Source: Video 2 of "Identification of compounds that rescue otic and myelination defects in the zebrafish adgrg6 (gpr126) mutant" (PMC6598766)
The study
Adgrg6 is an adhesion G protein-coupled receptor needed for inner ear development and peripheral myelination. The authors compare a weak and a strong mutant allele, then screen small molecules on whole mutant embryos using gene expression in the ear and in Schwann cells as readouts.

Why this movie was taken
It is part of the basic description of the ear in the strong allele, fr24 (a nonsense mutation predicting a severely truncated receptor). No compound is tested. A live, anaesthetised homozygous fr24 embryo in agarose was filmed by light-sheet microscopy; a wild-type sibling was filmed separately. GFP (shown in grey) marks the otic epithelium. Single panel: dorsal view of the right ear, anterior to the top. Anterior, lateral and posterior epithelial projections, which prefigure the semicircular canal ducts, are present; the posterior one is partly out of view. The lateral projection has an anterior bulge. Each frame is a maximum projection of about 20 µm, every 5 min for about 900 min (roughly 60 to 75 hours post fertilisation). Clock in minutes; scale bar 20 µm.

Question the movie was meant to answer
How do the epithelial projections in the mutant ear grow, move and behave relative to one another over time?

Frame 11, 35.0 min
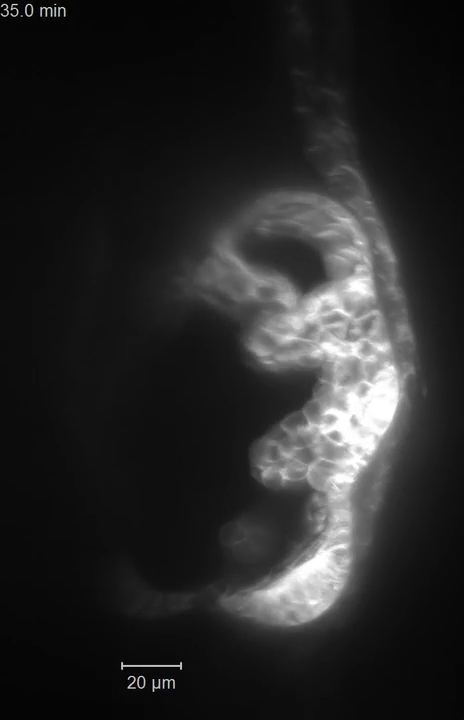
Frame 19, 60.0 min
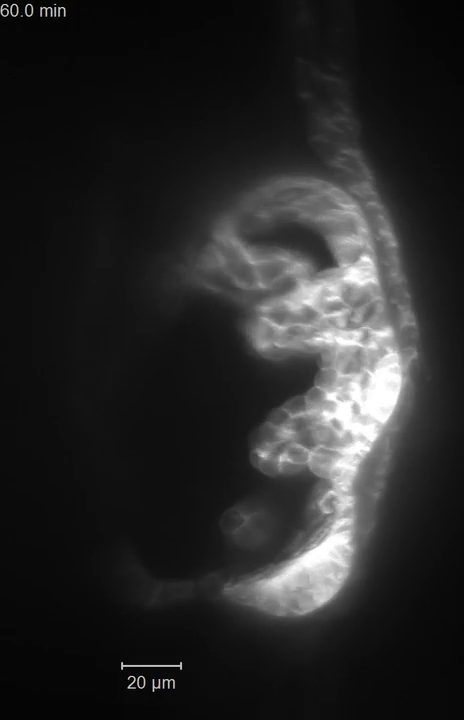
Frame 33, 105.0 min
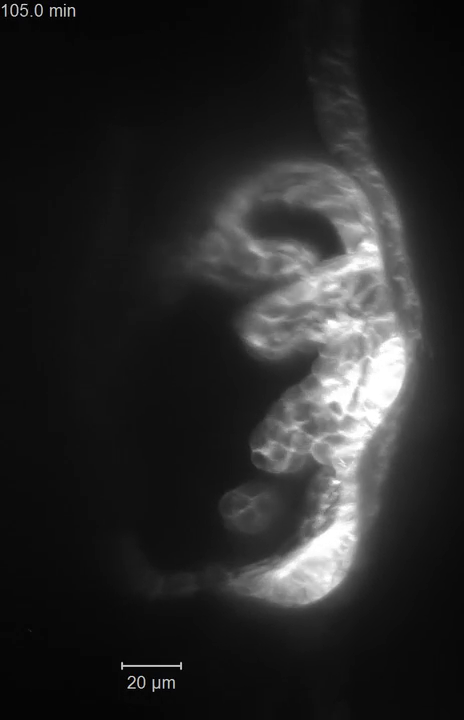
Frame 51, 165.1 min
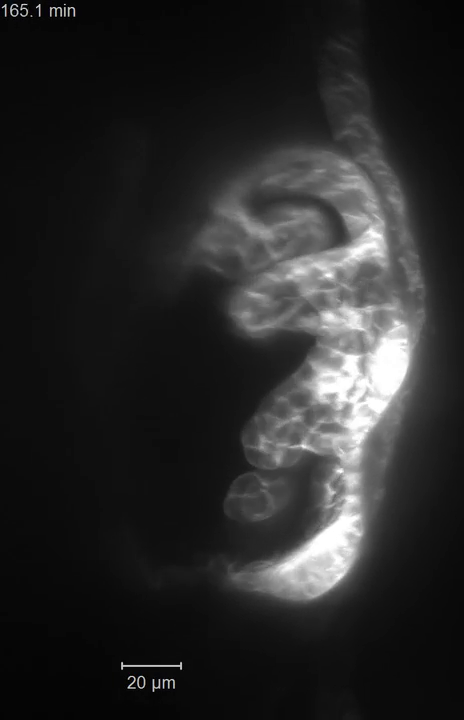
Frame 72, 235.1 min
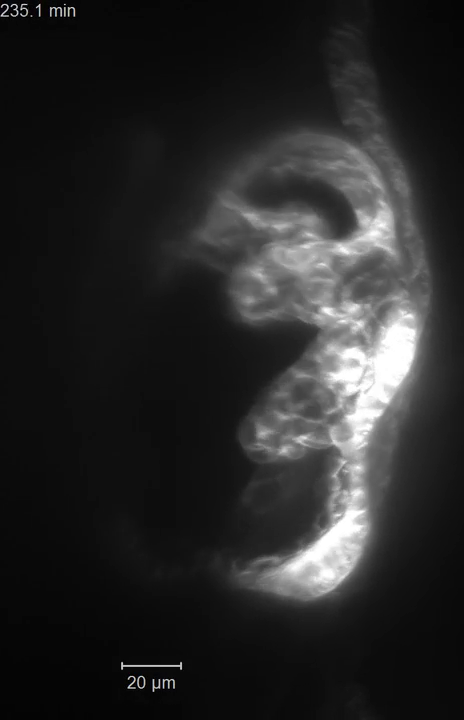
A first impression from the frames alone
Repeated reversible swelling and slimming of the anterior projection, possibly a pressure cycle. Seen: the projection is thick at about 60 min, slim at 105, thick and curled at 165, and slim again by 235, while the lumen pocket becomes shallow and deep in opposition. Established knowledge: hyaluronan swelling drives outgrowth, and the zebrafish endolymphatic sac inflates and deflates repeatedly at overlapping stages. Inference: the projection may respond to changing endolymph pressure or to matrix fluid moving along it, so the background's one-way overgrowth may not be the whole story. Two cycles do not establish periodicity.

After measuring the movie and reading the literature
Mutant ear projection rocks, then slips past neighbour
In one mutant fish ear the finger of tissue at the front really moves forward and back twice, but the second return leads straight into two unfused fingers slipping past each other, and nothing here shows that a pressure cycle drives either movement.

What cannot be tested comes first. This is one mutant ear and a 20 um projection: no volume, no endolymphatic sac and no puncture, so the cause of either movement is untested. The wild-type movie has its anterior projection largely out of view and gives no control for it.

The semicircular canals form when fingers of epithelium grow into the fluid-filled ear and fuse; in adgrg6 fr24 they overgrow and do not fuse. The first reader saw the anterior finger swell and slim twice. Its front edge does move forward and back, 2 of 2 times. The first retreat is 2.2-2.9 um at 3 of 4 columns, the second about 9 um at 4 of 4, against scatter of 0.5 um. The lumen pocket ahead goes from about 375 to 245, 360, 220 and 500 um2 at 0, 60, 95, 165 and 285 min. Thickness is weaker: the first slimming is about 3 um at one column and almost nil at another, and after 165 min the inner boundary is unreliable.

The second return is not a completed cycle. It continues to 285 min, the lateral bulge taking the finger's place, and within about 15 min the two exchange positions. That is 1 of 1 event and is what the authors call rolling around one another; Fig. 1C shows this ear before and after. In the first movement the lateral projection also goes forward and back, 3 of 3 columns, so the anterior finger is not acting alone.

I first thought the lateral projection led and pushed. That did not survive: surrogates match the correlation in 32% of trials, the order is opposite in the second movement, and no correlation holds over the whole window. The finger also thickens at 100-150 min while the lateral edge hardly moves, which suits matrix swelling or entry into the slab.

Against whole-ear pressure, the pocket roof shows no reversals and the right wall drifts steadily, although the posterior wall turns slowly. Small volume changes remain possible, and a common driver could move both projections in the first movement. Sharpness of the finger varies, so depth effects are not ruled out.

Published sac cycles at 60-65 hpf (PMC6008045) span 0.3-4.5 h, too broad for two intervals to test. I hold crowding and slipping at about 65% overall: strong for the second movement, weak for the first. New beyond the source paper is only the size and timing of these movements. Segmenting the original 200-slice stacks would decide it.

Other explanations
(a) Endolymph-pressure cycle, about 10%. For: published sac cycles start at 60-65 hpf with peaks 0.3-4.5 h apart, a range so broad that nearly any two events fit. Against: the pocket roof edge drifts steadily with no reversal (residual 0.13 um); tracked right wall and roof likewise, though the posterior wall turns slowly (about -0.7 um near 95 min to +0.4 by 285) and the roof track turns back about 0.3 um after 285. The second opening ends in an exchange of projections. Not excluded: small volume changes, or a pressure change that moves only soft projections. The lateral and anterior edges moving together in the first movement is also compatible with a common driver.
(b) Local matrix swelling or fluid movement in the AP, about 15% as main cause, likelier as contributor to the 100-150 min thickening. Its reversal is not shown.
(c) Drift or tilt out of the slab as main cause, about 10%. For: large in-plane drift, fastest early; the posterior projection enters and leaves the slab; AP sharpness is not constant (0.054 at 30 min, 0.065 at 75, 0.056 at 180, 0.073 at 225, 0.055 at 270; roof 0.042-0.055), so depth effects on thickness cannot be ruled out. Against: no matching reversals in roof or right wall.
(d) Splice or display step: registered image jumps only at about 290, 345, 365 and 410 min, outside the claimed window. The 290 min jump coincides with the exchange, but the change is continuous across frames 83-94.

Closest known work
Nearest: PMC6598766 (source, opened): same ear, rolling and growing past already reported. Left as new: only timing and size of two forward-and-back movements in one ear.
PMC6008045 (opened): wild-type endolymphatic sac inflates and deflates from 60-65 hpf; different structure, no cyclic canal projections in passages read.
PMC6773445 (opened): pressure-driven vesicle growth at 16-45 hpf, before canals.
PMC9458858 (opened): hyaluronan and proteoglycans in projection outgrowth; no reversible swelling in passages read.
PMC10273346 (opened): live imaging of wild-type pillar fusion; no cycles in passages read.
PMC11475505 (opened): review, overgrowth and non-fusion.
PMC10952222 (abstract only): later drug screen.
Munjal 2021 (PMC8722442) and PMC3912824 (tried for Geng 2013, id unverified) were unavailable, so earlier reports of such motion there are not excluded.

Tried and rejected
Lateral projection as leader: rejected (surrogate 32%, opposite order in the second movement). Posterior projection as a pressure reporter: outline segmentation in a check leaked into background, so its near-flat area (about 522-597 um2) is not a measurement; by eye it shows no slim phase near 100 min, weak evidence only. Gradient edges for the lateral projection gave correlations of both signs through border jumps, replaced by half-level edges. Whole-ear length from outlines jumped 130-168 um, unusable. A first tracker failed. AP patch tracking locks after about 165 min and is not used there. Wild type: the lateral-projection edge makes one slow excursion, 121.3 to 131.6 to 122.9 um, over about 200-560 min while pillars form: 1 of 1 wild-type ear, a different projection and a slower time course, so it shows only that the measure finds a visible case and that a wild-type projection edge can move and return. Wild-type AP thickness not measurable.

